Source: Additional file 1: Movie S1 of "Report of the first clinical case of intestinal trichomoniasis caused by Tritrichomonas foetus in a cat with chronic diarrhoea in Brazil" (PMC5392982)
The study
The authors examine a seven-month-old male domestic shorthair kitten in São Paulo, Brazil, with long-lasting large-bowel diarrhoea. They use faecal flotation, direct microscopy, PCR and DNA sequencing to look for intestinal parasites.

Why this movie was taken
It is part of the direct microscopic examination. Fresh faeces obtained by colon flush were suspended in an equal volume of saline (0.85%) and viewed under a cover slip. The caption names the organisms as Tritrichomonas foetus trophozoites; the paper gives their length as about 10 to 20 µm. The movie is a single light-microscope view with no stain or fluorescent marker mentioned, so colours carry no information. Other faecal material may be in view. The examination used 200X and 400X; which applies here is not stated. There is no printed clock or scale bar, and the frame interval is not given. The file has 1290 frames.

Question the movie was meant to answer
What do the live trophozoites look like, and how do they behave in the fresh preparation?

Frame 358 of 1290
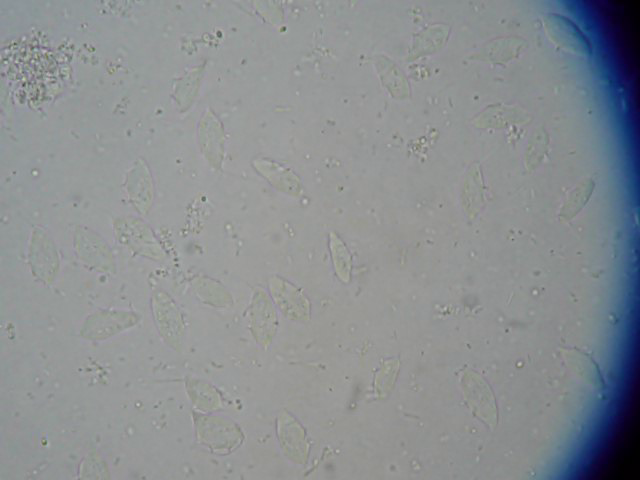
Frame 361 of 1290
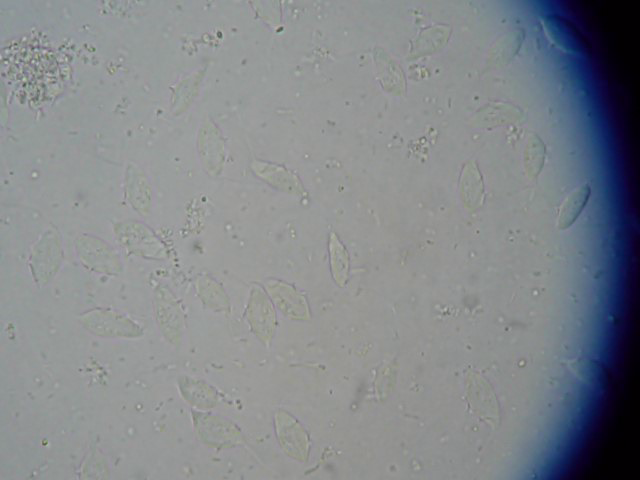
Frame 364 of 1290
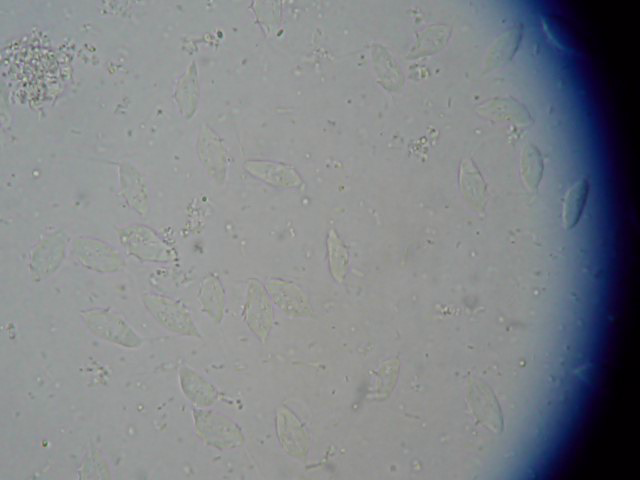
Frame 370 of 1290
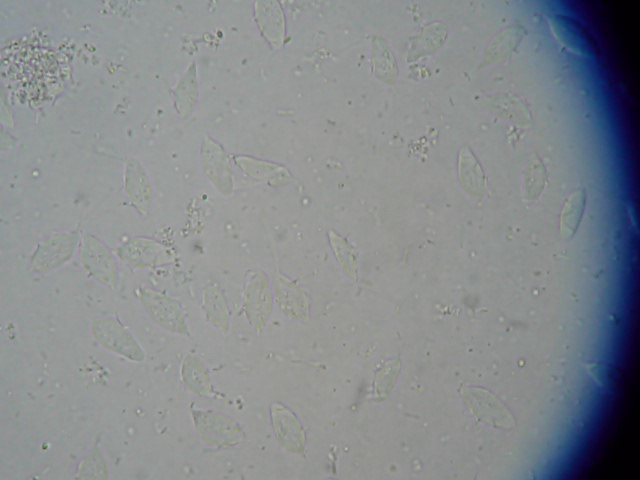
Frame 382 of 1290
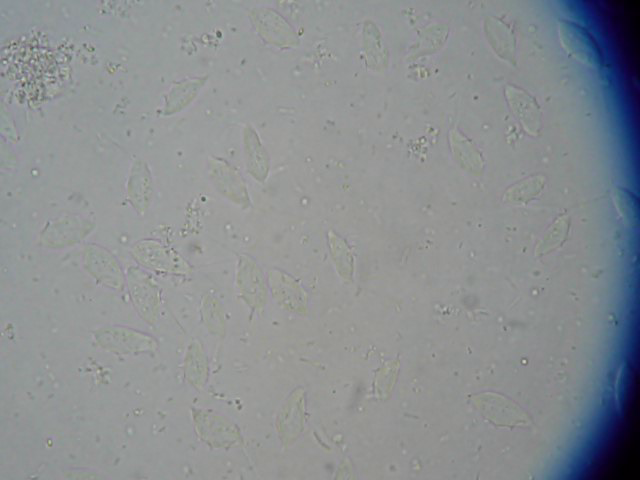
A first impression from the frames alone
Cells that met as strangers travel side by side for several body lengths without locking their headings. Seen, from the notes and sheets: two central cells converge by 358, lean apart and together, and co-travel more than four body lengths until about 718. Two others do so for nearly four lengths (about 1081-1231). Most other contacts break quickly. Inference: weak adhesion, entangled flagella or hydrodynamic coupling. Because the first pair formed by arrival, it is not an unfinished division.

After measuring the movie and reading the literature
One parasite pair meets and swims together
In one movie, one pair of gut parasites that arrived from different places stayed side by side for about six body lengths, longer than randomly paired cell paths predict, but nothing visible shows what, if anything, held them together.

Trichomonads normally swim singly in a wet mount, so two that meet and then travel together raise the question of what holds them. The tests that would answer it, blocking adhesion, repeating at low density and resolving the flagella, cannot be done here. This report therefore covers behaviour, in 1 pair of the 2 claimed.

The first pair is real. One cell came from the upper left and the other lay lower beside debris, 165 px and more than three body lengths apart at frame 181, so unfinished division is very unlikely. From 349 to 718 their centres stayed a median 36 px apart and never beyond 48 px while they moved 273 and 314 px. Neighbouring cells and debris did not move with them. Their headings varied by a median 30 degrees. They were together at 724; by 736 one had left at the top edge and the other had stayed.

Is this more than chance? Pairing one partner's path with other cells' real paths, after removing the pair's own fragments, left 1.2% within 50 px at 180 frames, and none of 17,136 overlapping placements lasted beyond 240. Pair 1 lasted about 370. That favours some coupling, but the pair was chosen for its length, and few null paths are long enough to test 370 frames directly.

Several results cut against a broader claim. Contact survival matched chance at 60 frames. The second pair opened to a full body length and lasted a time that chance should produce a few times. The automatic tracker followed no other contact beyond 105 frames and broke pair 1 itself into pieces, so it cannot say how common or rare long pairs are. Front ends were closer than rear ends in 73% of pair 1 readings, against 56% in other close cells heading the same way, a small difference. Velocity correlation was 0.83, but 0.44 once mean motion was removed.

A temporary contact, perhaps sticky or tangled flagella, is the best account at about even odds; chance is a serious rival. T. foetus connected through flagella has been shown in fixed cells (PMC8630684). What remains new is one live pair followed from arrival through joint travel. The source paper mentions only jerky forward motion, and its Fig. 1 shows some touching cells without comment.

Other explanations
1. Chance co-travel of two independent cells heading the same way in a crowded field. About 0.33. For: short-contact survival matches the null up to about 60 frames; pair 2 (about 120-150 frames) falls where null survival is 3-9% per contact, expected a few times among 85-93 contacts; 31% of cells have a neighbour within 45 px. Against: pair 1's duration and correlation.
2. Hydrodynamic coupling or confinement under the cover slip without a bond. About 0.14. For: model swimmers near a wall collide, and large groups of pullers can be stable (PMC10300678). Against: velocity correlation is only 0.02 at 35-50 px and 0.12 at 15-35 px, the latter from 64 samples.
3. Unfinished division with a tether. About 0.02. For: T. vaginalis daughters can stay joined by a tube of about 7-32 µm (PMC9222396). Against: pair 1 was 165 px apart at 181, over three body lengths, with other cells between.
4. Shared flow or drift. Under 0.01: neighbours correlate at -0.20 and debris moved about 5 px.

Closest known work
Nearest: PMC8630684 (opened, passages). Scanning electron microscopy shows T. vaginalis and T. foetus connected through flagellar swellings. Same: contact between cells through flagella, same species. Differs: fixed cultured cells, and no live co-swimming in the passages read. What is left as new: one live pair followed from arrival through about 370 frames of joint travel.
PMC10747464 (opened, passages): T. vaginalis flagella touch neighbours and seem to take part in approach; clusters have fragile attachments. Differs: other species, monolayers and clusters.
PMC9222396 (opened, passages): dividing T. vaginalis joined by a nanotube-like bridge. Differs: daughters, not cells that met.
PMC10300678 (opened, passages): theory of swimmers meeting near walls. Differs: spherical models.
PMC4364588 (opened, passages): T. foetus review with aggregates on host cells and forward motility; no paired swimming in those passages.
PMC10270686 (not opened, abstract only): membrane connections between T. vaginalis.

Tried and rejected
- 'Cells generally stay paired' is not supported: short-contact survival matches the null up to about 60 frames.
- 'Most other contacts break quickly' is not established either: only 29-32 of 85 contacts were seen to end, and tracking stops at 105 frames.
- The front-end hinge as strong evidence: weakened by the control, 73% against 56%.
- The first surrogate test included pair 1's own fragments, giving 1.45% at 240 frames; repeated without them, 0% with 1 at risk.
- Unsupervised detection failed by eye and was replaced by a trained classifier tested on held-out frames. A parameter search gave no output.
- Automatic tracks broke pair 1 into 7 fragments, so it was followed from eye-placed seeds.
- Limits: null cells may pass through each other; frame interval unknown.

